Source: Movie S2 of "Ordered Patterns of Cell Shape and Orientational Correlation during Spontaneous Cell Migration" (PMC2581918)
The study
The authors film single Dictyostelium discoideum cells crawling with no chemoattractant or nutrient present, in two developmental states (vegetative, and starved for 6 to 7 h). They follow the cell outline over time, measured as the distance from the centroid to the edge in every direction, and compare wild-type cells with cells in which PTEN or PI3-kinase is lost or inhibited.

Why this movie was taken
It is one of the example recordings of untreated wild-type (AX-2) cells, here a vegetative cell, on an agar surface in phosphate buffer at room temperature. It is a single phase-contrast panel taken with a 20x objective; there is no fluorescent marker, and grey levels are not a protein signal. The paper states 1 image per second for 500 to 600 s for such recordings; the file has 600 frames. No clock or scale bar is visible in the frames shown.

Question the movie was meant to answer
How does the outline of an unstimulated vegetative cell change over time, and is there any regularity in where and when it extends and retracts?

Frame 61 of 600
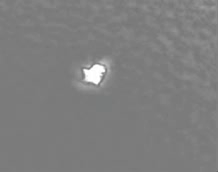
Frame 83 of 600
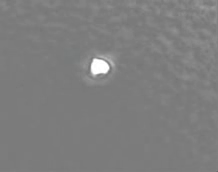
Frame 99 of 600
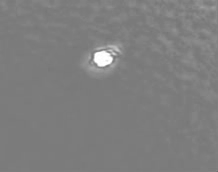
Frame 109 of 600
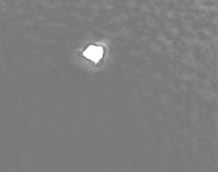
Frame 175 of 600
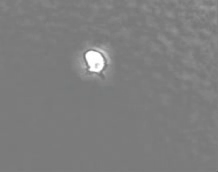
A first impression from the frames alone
The extending side circles the cell one way, pauses for a straight run, then circles the other way. Seen: from about 61 to 210 the leading side and travel direction turn counterclockwise through successive fronts (99, 109, 175, 203), roughly 290 degrees in total by the earlier measurement. Direction then holds until about 300, and from about 391 to 485 the active edge moves clockwise from the old rear over a flank to the far end. Known: the cortical signalling and actin network of Dictyostelium is excitable and can carry travelling waves. Inference: one travelling activity could circulate, and its sense could be reset when a new site ignites at the rear. Rotation itself may be a pattern the authors were selecting for. The less expected part is that the same cell changes sense, and that the change follows a rear-seeded reversal. Sequential neighbouring pseudopods would look the same.

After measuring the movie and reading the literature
Crawling amoeba turns left, then right
In one film of an amoeba crawling without any cue, the advancing side turns one way and later the other, apparently through separate protrusions rather than one circulating wave, and the paper already shows such a cell changing its sense of rotation.

What would settle a circulating wave, a signalling or actin marker in many cells, cannot be tested here. This is one cell, with one turn of each sense, in phase contrast.

I outlined the cell in all 600 frames. The first reader's directions largely hold: the advancing side turns about 290 degrees counterclockwise from frame 61 to 201, stays roughly steady to 300, swaps front and rear at 345-381, and then turns about 110-120 degrees clockwise by 485, with one backward excursion.

Is it one wave? The gain map has a diagonal at 85-112, then a break and separate patches. Part of the diagonal is a sudden whole-body shift at 101-110, with a still background. Cutting it out leaves the turn counterclockwise in four of four versions, so I withdraw my earlier doubt about its sense. Measured on the substrate, both windows are handed, in opposite senses; after centring each outline, none of five sub-windows is. I checked what that means with synthetic crawling cells. A rotating lobe passed both tests in four of four; separate patches stepping one way passed only the first, four of four; random patches passed neither. The counterclockwise run thus looks like separate protrusions stepping one way.

Against this reading: the aligned test is near threshold for the clockwise run (p=0.08) and for the whole movie (p=0.047); it misses the authors' own rotating starved cell; and at 397-429 ruffles do travel over one flank. Short local waves remain possible. Whether the runs are longer than chance is unclear: two of nine settings say so.

Of four other movies, two move enough to judge. A pten-null cell turns far both ways at every setting; the rotating starved cell only partly.

The paper calls this its rotating vegetative example and apparently plots it as Fig 2B cell 2, although my autocorrelation tilts less. Fig 3B shows one vegetative cell switching from right- to left-handed rotation, and Fig S5 shows reversals within minutes. Its clustering discards sense. Only the sense change within this record goes unmentioned. Li and colleagues report equal left and right turns that tend to alternate; Bosgraaf and van Haastert report near-random de novo pseudopods interrupting runs.

Seen: edge positions and directions. Untested: cause of the turns, the shift, and the swap. Verdict: real turns, probably stepwise; wave-with-reset unsupported; handedness change already in the source paper.

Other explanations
(a) One travelling activity that circulates and has its sense reset by rear ignition: about 7%. For: lab-frame handedness of opposite signs in the two windows, and a swap between them (1 event). Against: break in the band, aligned test negative where a synthetic lobe was found 4 of 4 times. Cannot be excluded if weak: an earlier noisy synthetic was missed (p=0.16) and S5 was missed.
(b) Short lateral waves under about 150 deg with independent re-initiation: about 18%. Fits 85-100 and 397-429, and the p=0.08 in 391-486.
(c) Directions random with no persistence: about 5%, overlapping with the best explanation. Lab handedness argues against it (synthetic random patches 0 of 4); run length is equivocal (2 of 9 settings).
(d) Stage, segmentation or codec artefact: under 5% for the directions. Passive slip making the CCW link: contributes to the total but does not decide the sense (4 of 4 excisions).

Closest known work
Nearest: PMC2581918 (source, opened): same cell type, rotation and right-to-left handedness change in one cell; differs in 10-20 min epochs and no mention of a front-rear swap. Left as new: only that this record seems to change sense within about 10 min, n=1. PMC2358978 (Li 2008, opened): circling either way, large increases and decreases of the direction angle, left and right turns equally frequent, next turn opposite 2.1 to 1; differs in tracking centroids, not edges. PMC2668753 (Bosgraaf 2009, opened): split pseudopods alternate about 3:1 over same-side hops, de novo ones are nearly random and interrupt runs; note a one-way series as in 61-211 is the less common case there. PMC3305346 (Driscoll 2012, opened): shape waves run front to back on roughly alternating sides; like the local flank sweep. PMC6432713 (opened): Ras/PIP3 waves along the periphery of latrunculin- and caffeine-treated cells; supports a wave in principle, not in crawling cells.

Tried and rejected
Stage drift rejected (one frame-500 registration in a check failed and was replaced by local ones). Duplicate frames rejected. First segmentation lost dim protrusions, replaced. My first claim that removing frames 101-110 would make the shorter arc clockwise was tested and withdrawn. My first claim that reversing excursions arise in 15% of random series depends on smoothing (1.5-53%) and is withdrawn as evidence. 'Four of four movies repeat' is withdrawn (2 too slow). Radius autocorrelation gives handedness signs opposite to the lab gain map (61-211 -0.10, 391-486 +0.13). My autocorrelation of the whole movie tilts less than the published Fig 2B one, which counts against an exact match.

